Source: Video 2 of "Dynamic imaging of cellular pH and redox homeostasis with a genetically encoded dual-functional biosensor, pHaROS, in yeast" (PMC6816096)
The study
The authors built pHaROS, a fusion of iLOV (redox-sensitive) and mBeRFP (pH-sensitive), to follow redox potential (Eh) and pH together in living cells, mainly budding yeast.

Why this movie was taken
It is an example of wild-type BY4741 yeast imaged through budding, with the probe sent to the nucleus (NLS-pHaROS). Spinning disc confocal, 30 °C, one frame every 5 min; the printed clock runs from -5 to 105 min. Single panel on black. The colours are a computed ratio, not raw brightness: in Video 2, Eh from iLOV (488 nm) over the calculated maximum mBeRFP signal (561 nm), scale -310 to -250 (presumably mV); in Video 1, pH from mBeRFP 561/488 nm, scale 5.0 to >7.4. No colour or size bar is seen in the frames. White outlines are drawn on; the paper does not explain them, but they probably mark cell edges.

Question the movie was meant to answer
Does the sensor ratio in the nucleus change while a yeast cell buds, and if so when?

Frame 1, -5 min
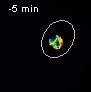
This budding yeast cell has not yet visibly budded: a single smooth oval outline, probably the cell edge, encloses one compact nucleus, which fits G1 or the approach to bud emergence. The negative clock suggests that zero was set to a budding event, though that is a guess.

The NLS carries pHaROS into the nucleus, so the dark remainder of the cell, including cytoplasm and probably a vacuole, is simply unreported. Within the probe, iLOV responds to redox potential and mBeRFP to pH. Yeast normally holds its cytosol near neutral with the plasma-membrane proton pump Pma1 and the vacuolar V-ATPase, and keeps glutathione and thioredoxin reduced using NADPH. Protons and small thiols pass through nuclear pores, so the nucleus should largely follow the cytosol. The experiment asks whether that balance shifts as the cell commits to a bud and divides its nucleus.

For now the nuclear ratio is mottled, with low and high patches side by side. Protons and glutathione should diffuse across so small a nucleus in well under a second, so these patches are probably mostly pixel noise in the ratio or uneven probe, perhaps around the nucleolus, rather than separate chemical domains. The nucleus-wide average over time is the safer readout, whether it reports Eh or pH.

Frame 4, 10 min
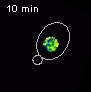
The cell has now committed to division and is building a daughter. Its outline is still unbudded at 0 min, a small bud stands at one end by 5 min, and the bud is about half again as wide by 10 min. This supports the guess about clock zero, which falls on the last unbudded frame. In budding yeast, Cln-Cdk1 activity lets Cdc42 mark one cortical site, where actin cables deliver vesicles of membrane and wall enzymes and turgor pushes the softened wall outward. The mother's outline has exactly the same size throughout, so it may be a reused tracing and says little about mother growth.

The nucleus remains undivided in the mother. It seems nearer the bud at 5 min and back by 10, but the paper's companion ratio movie, apparently of this same cell, shows no such approach and puts the nucleus on the far side of centre. The outlines were probably placed by hand, so movement toward the bud cannot be read here. The nuclear profile is about 10% wider at 10 min than at -5; growth, brighter probe or focus could all do this.

The nuclear ratio looks lower around 0 to 5 min, then intermediate and more even, a dip no larger than the flicker. The high-ratio side also swaps between frames, which argues against the nucleolus and suggests noise or nuclear movement between exposures.

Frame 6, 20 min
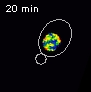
The cell stays in its small-bud stage, with the daughter growing slowly and the nucleus still single and round in the mother. The bud is no wider at 15 min and only about a tenth wider by 20 min, near the limit of the outline, so its growth looks slower than just after emergence. In budding yeast this stage usually overlaps S phase, driven by Clb5/6-Cdk1, but nothing here reports DNA replication.

The nucleus again seems to come closer to the neck at 15 min and back off by 20, but the companion movie shows no approach, so the outline's placement is the likelier cause. There is no sign yet that the nucleus is held at the neck for mitosis.

The nuclear profile keeps widening, by about 5% at 15 min and 12% more at 20, and is now about 30% wider than at -5 min after growing in every frame. Such a run is less like one jump in focus. Taken as a sphere it would mean more than doubling in 25 min while the cell adds only a tiny bud. That is hard to reconcile with the fairly constant nuclear-to-cell ratio described in fission yeast (PMC9410708), so some real growth is possible, but accumulating probe or a slow focus change probably adds to it.

The nuclear ratio dips at 15 min and rises at 20 min, with patches again rearranged. This reversal shows no sustained shift in Eh or pH.

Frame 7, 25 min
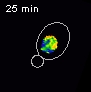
The daughter keeps growing while the nucleus stays undivided in the mother. The bud widens by about a sixth, roughly 60% more volume if it is a sphere. This second consecutive increase makes the growth credible, and it looks faster than over the previous 10 min, probably reflecting continued actin-guided secretion into the bud.

The nucleus makes no clear move within the mother: its distance from the neck is almost unchanged. Its profile has stopped widening and holds near the size reached at 20 min, so the earlier increase has not reversed. The nucleus's bud-facing side looks ragged, but nothing extends into the neck, so mitotic entry into the bud is not visible.

The nuclear ratio is now low along the bud-facing flank and higher on the opposite side, with little clear change overall. Movement of the nucleus between the two exposures could produce this edge-to-edge pattern; a lasting Eh or pH gradient is unlikely given fast diffusion.

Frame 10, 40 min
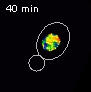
The daughter is now in sustained growth while the nucleus stays in the mother, before any visible mitosis. The bud widens in each frame by a similar step, by about a third overall, which would more than double its volume if it is a sphere. It stays round, as expected once Clb-Cdk1 activity spreads secretion over the bud surface rather than its tip, though an outline cannot show this. The mother's outline is identical throughout and may be a reused tracing, so its constancy is weak evidence for bud-directed growth.

The nucleus remains a single rounded body away from the neck. It shifts back and forth along the mother by only a few percent of her length, no more than the uncertainty in where the outline sits, so Kar9- and dynein-dependent positioning for division is not yet evident.

The nuclear ratio looks modestly higher at 35 and 40 min, but low patches persist and move. If real, this means a more oxidised nucleus if the readout is Eh, or a more alkaline one if it is pH; two frames do not yet separate it from flicker.

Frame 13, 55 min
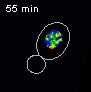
The daughter keeps enlarging while the cell remains before any visible mitosis. The bud widens by about 15%, roughly half again in volume if it is a sphere, consistent with secretion still feeding the bud. The nucleus stays single and undivided near the middle of the mother, well back from the neck at 50 and 55 min; the companion movie of this cell places it there too, so this position is firmer than the earlier ones. Persistent tethering at the neck before anaphase is therefore still not evident.

The nuclear ratio makes its clearest swing so far. It is high across nearly the whole nucleus at 45 min, the third elevated frame in a row, then turns mixed at 50 and mostly low at 55. Random pixel noise alone should not shift the whole nucleus together, so independent pixel flicker does not explain this rise. It could be a transient oxidation followed by reduction if this is Eh, or alkalinisation then acidification if pH. However, whole-nucleus jumps from frame to frame are about as large in the paper's Eh or pH movie of a cell that budded but could not divide its nucleus. Focus, signal level or exposure timing can therefore move the whole ratio, and one cell cannot tie this swing to a cell-cycle step.

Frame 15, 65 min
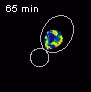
The nucleus has come right up to the bud neck, the position a budding yeast nucleus normally takes before anaphase. It closes part of the gap by 60 min and nearly all of it by 65, advancing by about a fifth of the mother's length in 10 min. It is also drawn into an oval, about 1.3 times longer than wide, with its long axis pointing toward the neck, and nothing is visible in the bud. That shape would suit a spindle lying along the mother-bud axis, but no spindle is labelled. In other work, Myo2 helps move the nucleus close to the neck, and cortical dynein then pulls spindle and nucleus through it (PMC8627559); Kar9 links the astral microtubules to Myo2 (PMC3983083). The nucleus barely shifts in the field while the cell outlines move past it, so the advance relies on the tracing, but the companion movie shows the same advance and the same elongation.

The bud does not measurably widen, so growth has probably slowed, although its outline may have been reused.

The nuclear ratio rebounds at 60 min, strongest on the flank toward the bud, then falls at 65 with a low interior and higher rim. The fall at 55 was therefore not a lasting reduction or acidification. The rim pattern probably reflects weak edge signal or channel misalignment.

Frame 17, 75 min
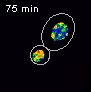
The cell carries out anaphase, dividing its nucleus through the neck. At 70 min one lobe fills part of the bud, a thin low-ratio bridge crosses the neck and the mother's lobe tapers toward it; by 75 two separate nuclei sit well away from the neck. This confirms that the approach at 65 min was premitotic positioning. In budding yeast the envelope stays intact, and after APC/C-Cdc20 triggers cohesin cleavage, spindle elongation and dynein pulling stretch the nucleus. The daughter's profile widens by well over a third from 70 to 75 min while the mother's narrows by about a tenth, consistent with material passing through before separation, though focus may contribute.

The daughter nucleus has the higher ratio in both frames; the mother's is raised at 70 and low again at 75. If real, the daughter is more oxidised (Eh) or more alkaline (pH). Other work attributes the separation of nucleoplasmic proteins between the two lobes in late anaphase to the narrowing bridge alone (PMC4102450), but protons and small thiols should also equilibrate through nuclear pores and the still-shared cytoplasm. Weak signal in a small nucleus could bias the ratio, so persistence matters.

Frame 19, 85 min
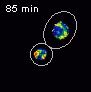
The cell has completed nuclear division and now looks like a late-mitotic mother-daughter pair. Both nuclei stay rounded and clear of the neck, with no bridge left. The next steps are usually mitotic exit, as Cdc14 helps silence Clb-Cdk1, then actomyosin ring closure and septum building, but a nuclear probe cannot show them, and the line across the neck is only the tracing.

The daughter widens by about 15% by 80 min, roughly half again in volume if spherical, then holds at 85. Such a step suggests the outline is updated intermittently, so the apparent pause at 65 min may not have been real. Its nucleus stays smaller than the mother's, fitting the known scaling of nuclear with cell size.

The daughter's ratio eases only slightly at 80 min and falls to a patchy, lower mix at 85, while the mother's rises at 80 and drops again. The daughter's average is still above the mother's in both frames, though the gap is narrower than at 75, so the excess has now lasted four frames. The companion ratio, which reports the other quantity, is lower in the daughter than in the mother at 75 to 85 min. Opposite differences could mean one nucleus is more oxidised and more acidic, or more reduced and more alkaline, than the other. Both ratios rest on mBeRFP, however, so one error in a small, dim nucleus might push them apart.

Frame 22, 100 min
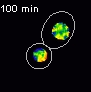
The daughter goes on growing after nuclear division, while the mother has not visibly started a new bud. The daughter widens in every frame, about 15% in all, which is roughly half again in volume if it is a sphere. This steady increase fits late mitosis passing into G1, when small newborn daughters usually keep growing before Start, partly because Whi5 must first be diluted or inactivated. Cytokinesis itself remains unseen.

The daughter's nucleus is about a tenth wider by 90 min, then nearly holds. Some of that may be post-mitotic import and envelope expansion, keeping pace with cell size, but a step that abrupt could also be focus. The mother's nucleus barely changes size.

The mother's ratio recovers from its low at 85 min to mixed at 90 and 95, then is mostly intermediate to high and more even at 100. The daughter's is high again at 90, clearly above the mother's for the fifth frame in a row, but by 95 and 100 the two averages match. The mother-daughter difference therefore lasted from first nuclear entry into the bud until about 20 min later and then closed. Restricted exchange ending at cytokinesis would not explain this, since separation should isolate the two cells further. Recovery of each nucleus, or a measurement bias that fades as the daughter's nucleus enlarges, is likelier.

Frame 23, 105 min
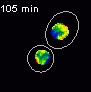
The mother and daughter now appear to be separating, the end of this division, about 30 min after their nuclei parted. Their outlines shared a boundary at 100 min and are now two closed shapes with a narrow gap, as the mother shifts away. In budding yeast, separation follows septum completion: Ace2, retained in the daughter nucleus (PMC2756959), turns on the chitinase Cts1 and other enzymes that degrade the primary septum (PMC6181423). Neither septum nor enzymes are visible, and the gap relies on the tracing. The daughter widens by about another 3%, near the limit of the outline, and its nucleus by somewhat more; the mother still has no new bud.

The ratio is high on the mother nucleus's side away from the daughter and low on its daughter-facing flank. The daughter's high side has swapped, while the two nuclear averages remain close. The two gradients run in nearly opposite directions, and the companion ratio shows the same pair of gradients. That fits separate movement of the two nuclei between exposures better than one fixed channel offset or real chemical domains. Across the movie, the 35-45 min rise is the most sustained swing in the mother's nucleus and the 70-90 min daughter excess the longest difference between nuclei, but one cell shows no convincing Eh or pH change tied to budding.

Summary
A budding yeast cell builds its daughter by directing secretion to one cortical site, then draws its nucleus to the neck and divides it between the two, normally inside an intact envelope. Here the cell was unbudded at -5 and 0 min and had a bud by 5 min. The bud enlarged through most of the movie; the mother's outline kept one size, but that tracing was probably reused. The undivided nucleus lay well back from the neck at 50-55 min, became oval toward the neck at 60 and reached it by 65. It stretched through the neck at 70 min and was two separate nuclei by 75. The daughter kept growing afterward, and the outlines parted by 105 min with no new bud on the mother. Earlier nuclear movements cannot be trusted: the companion ratio movie, apparently of this same cell, places the nucleus elsewhere within the same outline until about 45 min.

NLS-pHaROS reports only the nucleus, whose small-molecule chemistry should largely follow the cytosol. Its ratio fluctuated throughout, with a rise at 35-45 min, a fall by 55, a rebound at 60 and a daughter excess from 70 to 90. Polarity, cyclin-Cdk activity, spindle and septum were not labelled.

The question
The movie answers this partly. The measured nuclear ratio does change, but no change can be tied convincingly to budding. Around bud emergence (0-10 min) a dip was no larger than the flicker. The clearest swing in the mother's nucleus came later: high at 35-45 min, mostly low at 55 and rebounding at 60, before nuclear division. The daughter's nucleus then averaged above the mother's from 70 to 90 min and matched it from 95. At 105 min opposite gradients suggest movement between exposures. In the paper's movie of a cell that budded but could not divide its nucleus, the ratio jumped from frame to frame by about as much, so a jump alone does not mark division. One cell and a changing focal slice prevent a timing claim, and the frames cannot tell whether the readout is Eh or pH.

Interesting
First, the daughter nucleus had the higher ratio for five frames, 70-90 min, while the companion ratio was lower in the daughter from 75 to 90. A real difference in Eh and pH is possible, but both ratios use mBeRFP, and weak signal may bias a small nucleus in opposite directions. I am fairly sure of the difference in ratio but not that it is chemical. Imaging both channels simultaneously through the whole nucleus in many cells, with calibration and a neck-photobleaching test, would separate these.

Second, the nucleus lay far from the neck at 55 min, yet reached it by 65 and was dividing by 70. Late capture by Kar9 or dynein could explain this advance of about a fifth of the mother's length. I am fairly sure of the sequence, which both movies show, but not the cause. Spindle-pole and neck markers at 30 s intervals, in wild type, kar9Δ and dyn1Δ, would test it.

Third, the nuclear profile widened in every frame from -5 to 20 min, by about 30%, then held until about 55, and the mother's is still wide at 105. As a sphere that would more than double the volume while the bud was still tiny, so probe accumulation, focus or masking probably adds to any real growth. A nuclear-envelope marker with z-stacks would measure true volume.

